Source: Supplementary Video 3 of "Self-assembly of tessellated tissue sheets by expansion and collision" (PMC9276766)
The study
The authors pattern millimetre-scale epithelial monolayers of chosen shape, size, cell density and cell type on collagen-coated plastic using silicone stencils, remove the stencils, and film how neighbouring tissues behave over 2-3 days.

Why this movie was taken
It belongs to the basic description of pairs of tissues of the same cell type with different starting shapes; here both start as circles. Cells are wild-type MDCK-2 canine kidney epithelial cells, with no drug treatment mentioned. Before seeding, each tissue was labelled with a different CellBrite membrane dye, shown as green (upper tissue) and magenta (lower tissue), so the colour reports which tissue a cell came from. The dye is not made by the cells, so it is diluted as they divide and spread. Grey is phase contrast. Single panel, showing only part of each circle. 4x objective, one image every 20 min; printed clock 0 to 3600 min, starting about 30 min after stencil removal. Scale bar 500 µm.

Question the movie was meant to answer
How do two circular tissues of the same cell type behave next to each other over time, and if a boundary arises between them, where and how does it take shape?

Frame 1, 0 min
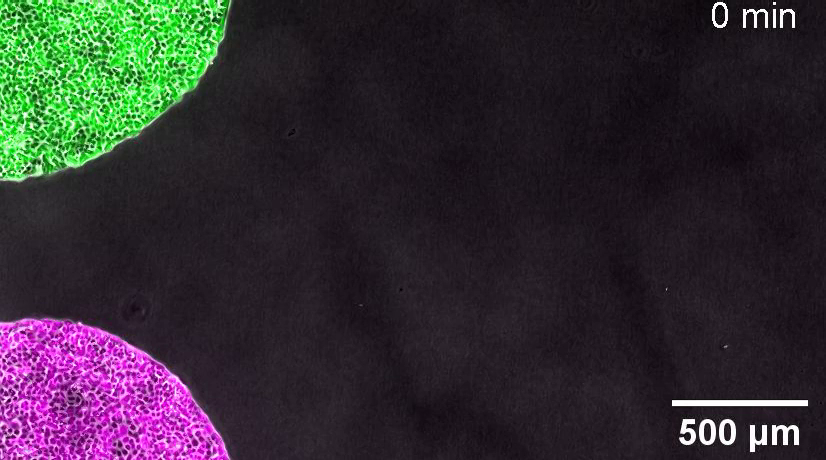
Two sheets of MDCK kidney epithelial cells face each other across bare collagen, which neither has yet begun to invade. In such monolayers, E-cadherin junctions join neighbours and couple their actomyosin cytoskeletons, while integrins grip the collagen. In other MDCK experiments, a newly freed edge makes cells extend lamellipodia and crawl outward, pulling on followers through their junctions. Cells behind the front spread and divide, and contact with other cells restrains further advance.

Both tissues are wild-type and should carry the same adhesion molecules, so the experiment asks whether they simply fuse and mix or keep a boundary, and how two round fronts set its position and shape. The CellBrite dyes record each cell's tissue of origin, not any difference in identity.

About 30 minutes after stencil removal, both tissues are still confluent, with small, tightly packed cells, and their margins keep the stencil's smooth arc. I see no leader-cell fingers or broad lamellipodia, so the edge cells have probably only begun to polarise toward the open space. The facing margins are about 500 µm apart at their closest here and diverge sideways as the circles curve away. If both fronts advance at similar speeds, they should meet first in the narrowest part, near the midline, with contact then spreading outward.

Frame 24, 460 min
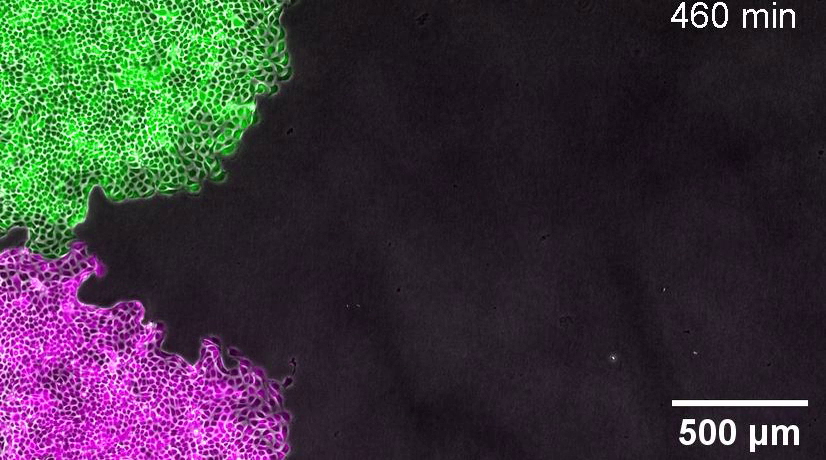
The freed margins have become migrating fronts, and the tissues have made first contact. Multicellular outgrowths appear on the upper tissue within 80 minutes and on the lower by 160, breaking up both smooth arcs. Front cells are larger and more dimly labelled than those behind, as expected when packed cells flatten and thin their dyed membrane. Leader cells with Rac-driven lamellipodia probably pull followers through E-cadherin junctions, while notches lag, perhaps restrained by contractile actin cables, as described in other MDCK fingers.

Contact forms between 300 and 380 minutes, where opposing outgrowths close the roughly 500 µm gap, each covering about half. This fits the prediction of similar speeds and narrowest-part contact, but fingers set the exact site: open pockets still flank the bridge. By 460 minutes the short interface remains sharp, with no visible mixing, so local contact probably curbs further advance. Whether junctions have formed across it cannot be seen. Free margins elsewhere continue outward.

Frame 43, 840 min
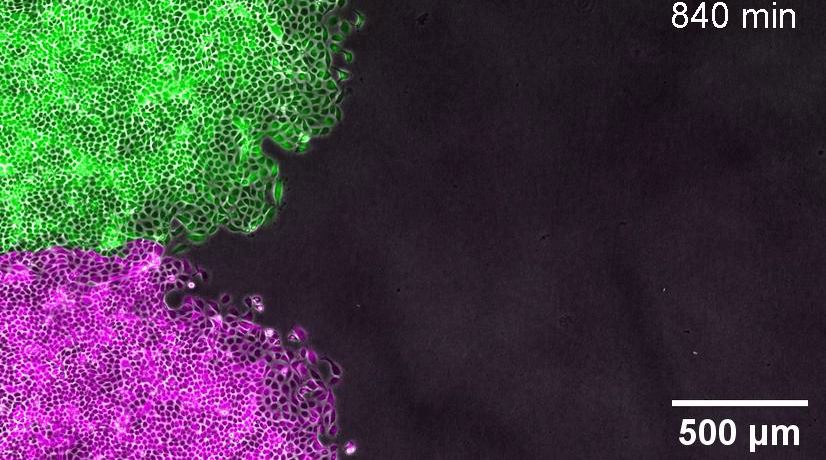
The two tissues are zipping together along the narrowing wedge between them. The pocket on the side away from the wedge closes by about 540 minutes, and the contact tip then travels some 350 µm along the gap as the curved margins converge. The joined stretch is now roughly 600 µm long.

The interface straightens rather than staying fixed: where the upper outgrowth first pushed in, the lower tissue regains some 40 µm, and the line then settles near the midline while the free margins advance about 200-300 µm. This supports contact-limited advance: equal tissues probably push and crawl about evenly against each other, so early bulges are evened out. It stays sharp in dye origin, and once-spread cells beside it now look more tightly packed, probably through continued inflow and division. Cohesion and crowding could prevent mixing without any difference in identity.

Within the lower tissue, an outgrowth rejoins its own sheet, enclosing bare collagen by 720 minutes that fills by 840. Lamellipodial crawling, perhaps with actin-cable contraction, could close it. A few cells separate from the ragged fronts, so cohesion there is incomplete.

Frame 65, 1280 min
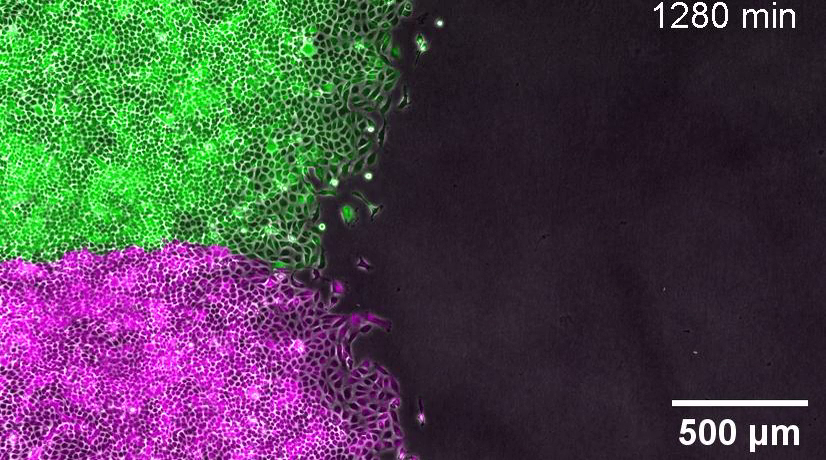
The wedge between the tissues is now mostly filled, and the contact tip has moved about 500 µm outward while the free margins gained only some 200 µm. Zipping can outpace crawling because converging fronts bring successive cells into contact. The cells also flow outward: one brightly labelled upper-tissue cell near the tip appears to travel some 300 µm along the boundary, falling behind the tip late on. The sheets therefore slide along the boundary without visibly crossing it.

The visible boundary, now over 1 mm long, stays sharp. Its older part shifts little, but its newest part bends toward the lower tissue, where an upper lobe filled more of the gap. Small local differences in advance probably set this shape. Cells beside the older boundary are compact; those near the tip remain spread, consistent with crowding developing after contact.

The two tissues still keep a notch about 200 µm deep at the seam, less than half its earlier depth. Cells also leave the front: a second bright upper-tissue cell pulls free at about 980-1060 minutes and crawls alone on the collagen, so adhesion at the edge remains loose.

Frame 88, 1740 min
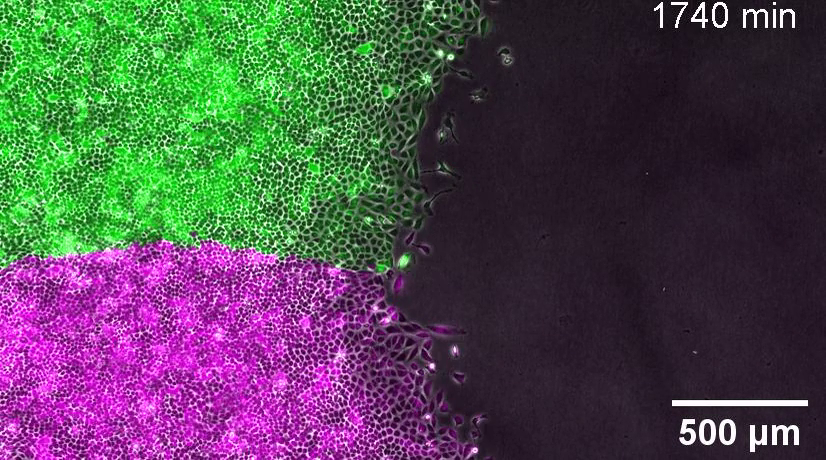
The two tissues now behave increasingly like one advancing sheet with a seam running through it. The contact tip moves outward by about 250-310 µm, roughly half as fast as before but still ahead of the free margins' 170-250 µm. Rapid zipping has therefore slowed toward ordinary forward migration, and the notch shrinks from about 200 to 150 µm.

The older boundary barely shifts, and its newer, bent part eases into a gentler arc, which suggests that pressure and traction are roughly balanced across it. One small exception to the clean separation appears on the older seam: by about 1580 min a lower-tissue cell at the base of a bulge loses contact with its own tissue and lies enclosed by upper-tissue cells, probably as neighbours rearrange around it.

The bright upper-tissue cell along the seam appears to travel about 360 µm and nearly catches the tip. The second bright cell, until now loose on the collagen, rejoins the edge beside it by about 1460-1500 min and later hangs only loosely from it, so detachment here is reversible. Nearby spread cells become compact, probably through proliferation and slower outflow. A few loose lower-tissue cells lie in front of the upper tissue, so isolated cells can stray where cohesion is weak.

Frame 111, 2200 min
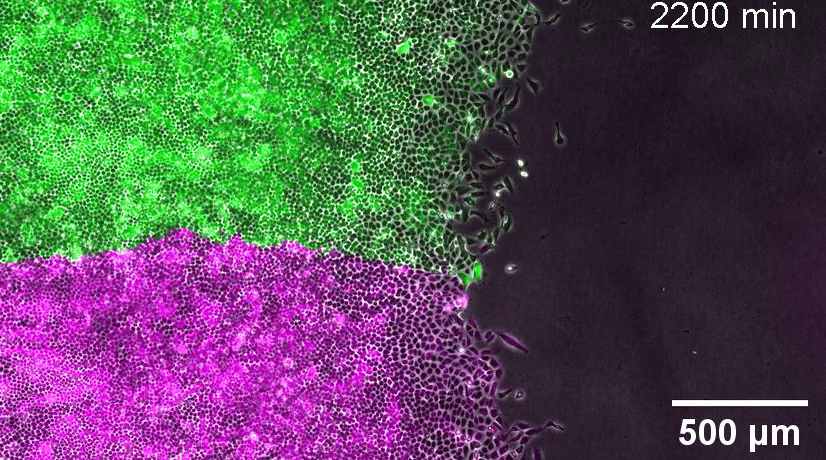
The two tissues keep expanding as one front. The seam end advances about 270-300 µm and the free margins some 230-300 µm, counting cells still loosely joined to the edge, so the notch shrinks only slightly. Two brightly labelled upper-tissue cells stay side by side at the tip, beside lower-tissue edge cells, so they travel with the front rather than passing across the seam. Whether they actively pull followers is unclear.

A labelled cell well inside the upper tissue drifts outward about 150 µm. Flow reaches still deeper, but weakly: tissue beside the oldest seam moves only some 45-60 µm, down from about 70-85 µm. Formerly spread cells are more compact, probably because division outpaces the space gained.

The seam remains sharp but not fixed: near its high point and further outward it bows some 30-50 µm into the upper tissue and becomes more jagged. Slight imbalances in pressure or outflow could cause this. At the front, a stray lower-tissue cell is overtaken and surrounded by upper-tissue cells, which is small-scale intermixing through the loose edge rather than across the packed seam.

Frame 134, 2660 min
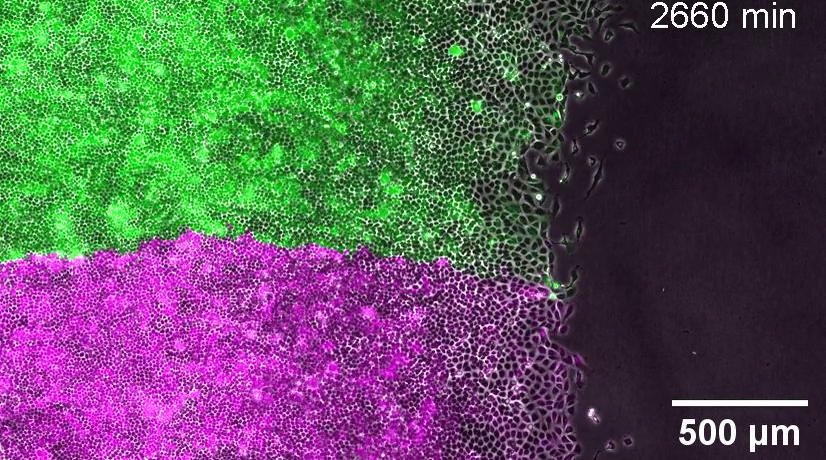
The core of the joined tissue comes almost to rest while its front keeps moving. Around the oldest 700 µm or so of the seam, cells drift 10 µm or less, where they had moved some 45-90 µm in the previous interval; labelled upper-tissue cells still drift about 180 µm nearer the front. Core cells also look smaller, so crowding has probably arrested them. In freely expanding MDCK sheets, the centre of large tissues becomes dense, nearly quiescent and stops cycling (PMC7498264). The compact zone extends outward, so division probably more than compensates for stretching in the moving region.

The seam end gains about 300 µm against roughly 200-270 µm for the free margins, leaving only a shallow notch. Cells in a concave notch may be drawn forward by neighbours on both sides as well as by their own crawling.

The seam stays sharp but grows more scalloped outward, with small lower-tissue bulges pushing into the upper tissue: local jostling rather than dispersal. Its high point shifts only about 30 µm. At its tip, the two bright upper-tissue cells elongate and separate. One slides in front of lower-tissue edge cells, then they sit together again, so exchange at the free edge remains limited.

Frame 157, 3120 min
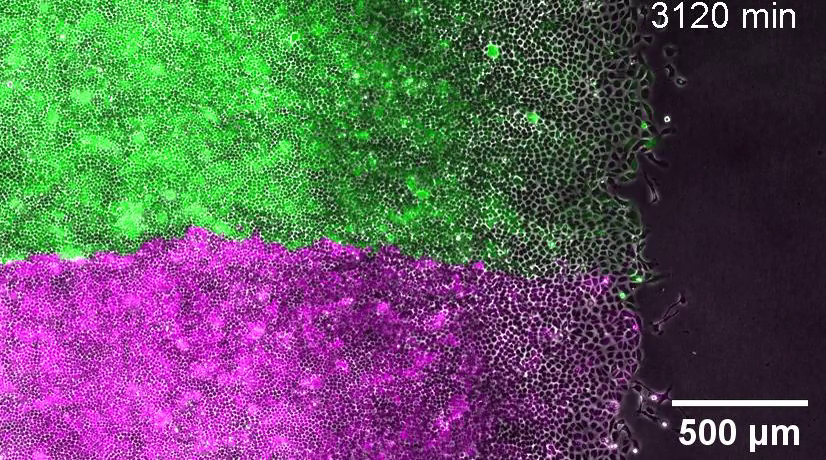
The joined tissues now advance along a nearly straight shared front, and the notch at the seam has almost disappeared. The seam end moves outward by about 270-310 µm, at least as fast as the margins' 200-300 µm, while the upper sheet overtakes or absorbs most of the loose cells ahead of it.

Behind the front, the resting core widens: cells around the oldest 700 µm of the seam stay put, and those out to about 1 mm now drift only some 20 µm. Labelled upper-tissue cells still drift about 200 µm near the front and 135 µm further back. The seam's high point barely moves, whereas small lower-tissue bulges nearer the front travel outward about 120-130 µm with the surrounding cells. The seam is thus held in place where cells are crowded and carried and lengthened where they still flow. Spread cells remain a narrow band at the front, with compact cells filling in behind, consistent with continued division.

The seam stays sharp where dye is strong. At its tip, one bright upper-tissue cell now sits beside lower-tissue edge cells, slightly past the seam's line: local exchange, probably because edge cells can rearrange more freely. Dye dilution makes the boundary there less certain.

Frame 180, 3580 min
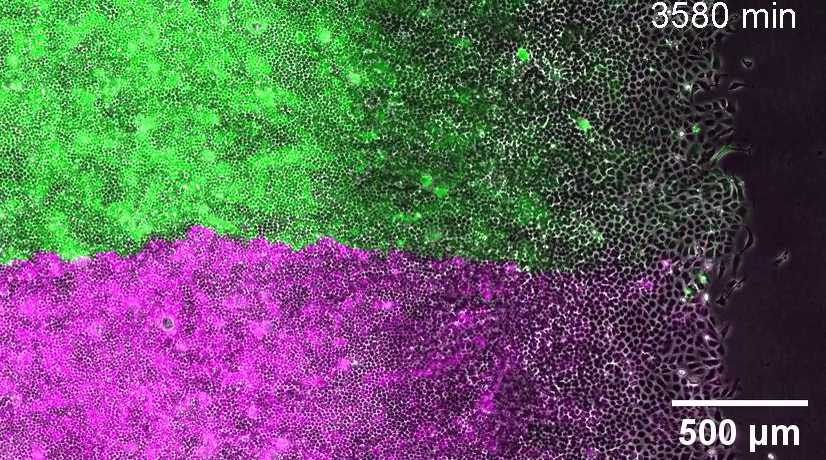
The two tissues finish as one expanding sheet with no clear notch left at the seam. The shared front gains about 280-300 µm, near 38 µm per hour, close to the roughly 30 µm per hour of single MDCK sheets (PMC7498264). Flow falls off behind it: labelled upper-tissue cells drift about 190 µm near the front and 70-110 µm further back, while tissue around the oldest 1.3 mm or so of the seam moves no more than about 15 µm, and the high point stays put. The resting core has therefore kept spreading outward behind the front. Compact cells still fill in behind the spread ones, as continued division would allow.

The two bright upper-tissue cells move only about 240 µm. From about 3360 min, the edge pulls ahead of them, leaving them embedded behind other spread cells, so they are not persistent leaders. A bright lower-tissue cell lies nearby, slightly to the upper side of the seam's projected line. This suggests limited interdigitation, but diluted dye hides their neighbours' origins.

Elsewhere the seam stays sharp, finely scalloped and near the midline, although a tiny lower-tissue island remains enclosed on the upper side. Equal tissues have thus made a lasting boundary from balanced collision, lengthened it by outward flow and probably fixed it by crowding, without sorting by identity.

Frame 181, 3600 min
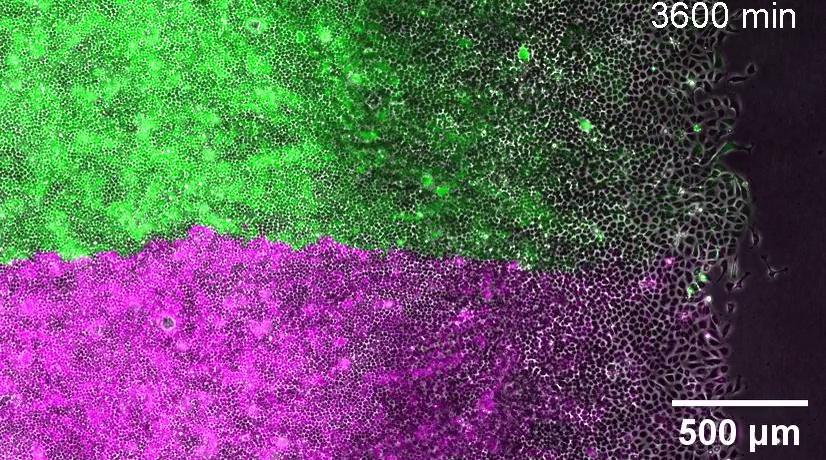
The joined tissues hardly change over this last 20 minutes, as expected at their recent pace. Labelled upper-tissue cells drift at most about 10 µm outward, the shared front gains too little to measure reliably, and the seam keeps its high point and fine scallops. Cells deep in the sheet are probably held by crowding and neighbour junctions, so rearrangement across the boundary is slow.

A loose cell ahead of the front behaves differently: if it is the same cell in both frames, it shifts roughly 50 µm and spreads several protrusions. Without neighbours to constrain it, it can probably reorient and crawl quickly, whereas cells in the sheet move together.

The movie thus ends with the tissues still joined along a sharp seam, at least where dye is strong. Near the front, dilution leaves its exact course uncertain, and these frames cannot show whether the boundary would eventually blur.

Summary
The two MDCK sheets expand, collide and become one tissue with a lasting seam. At 0 min their edges are smooth, facing each other across about 500 µm of bare collagen. Edge cells then spread into multicellular outgrowths, probably driven by lamellipodia and coupled to followers through E-cadherin junctions. Opposing outgrowths meet between 300 and 380 min near the narrowest part of the gap, and contact curbs local advance. The sheets zip outward along the wedge, fastest between 840 and 1280 min. The notch between them shrinks from about 200 µm at 1280 min to about 50 µm at 2660 min and has nearly gone by 3120 min. From 2200 min the crowded core almost stops moving, and this resting zone widens while the front keeps advancing. Older seam is therefore held in place, while newer seam is carried and lengthened by outward flow. Spread cells stay near the front and compact cells fill in behind, probably because division outpaces the space gained. At 3600 min the seam is still sharp where dye is strong, though finely scalloped.

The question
The movie answers where and how the boundary forms clearly, but why it lasts only partly. Matched circles collide, stop advancing into each other and keep a sharp boundary near the midline, with almost no mixing: one lower-tissue cell is cut off inside the upper tissue by about 1580 min, and a few strays are absorbed at the front. The boundary starts at first contact (300-380 min), extends by zipping (840-1280 min) and then lengthens with the shared front (1740-3600 min). Its high point hardly moves from 2660 min on, which fits a balanced collision followed by crowding and arrest. Related work reports a fixed sharp boundary for tissues of equal density and displacement by a denser one, and reproduces sharp boundaries with cells that move down pressure gradients (PMC10354467). Because both tissues are wild-type, an identity difference is unlikely to be needed. Forces and junctions are not shown, dye dilution hides the boundary near the front, and this is one pair seen in partial view.

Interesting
1. Dye stays strong deep in both tissues but fades toward the front by 3120-3600 min, and the strongly labelled core is also the part that stops moving. Outer cells may have divided and flattened more, while crowding slows division inside; the core of large MDCK sheets is known to stop cycling (PMC7498264). The gradient is clear; its cause here is uncertain, and dye loss could differ. Test with nuclear counting and EdU or FUCCI.

2. Loose, often elongated cells appear ahead of the sheets, are common at 2200 min, and many are later overtaken or absorbed. One bright upper-tissue cell leaves the edge at about 1000 min, crawls alone and rejoins it by about 1460-1500 min, so detachment can be reversible. That front cells weaken adhesion temporarily is a guess. Test with E-cadherin imaging and single-cell tracking.

3. The older seam becomes more scalloped between 840 and 3600 min without dispersing, and a few bright cells stray past its projected line at the free edge. Local division or flow may deform a crowded boundary, while edge cells exchange neighbours more easily. I am confident of the scallops, less so of the exchange. Test with stable nuclear labels in each tissue, division blocked or not, and traction maps.

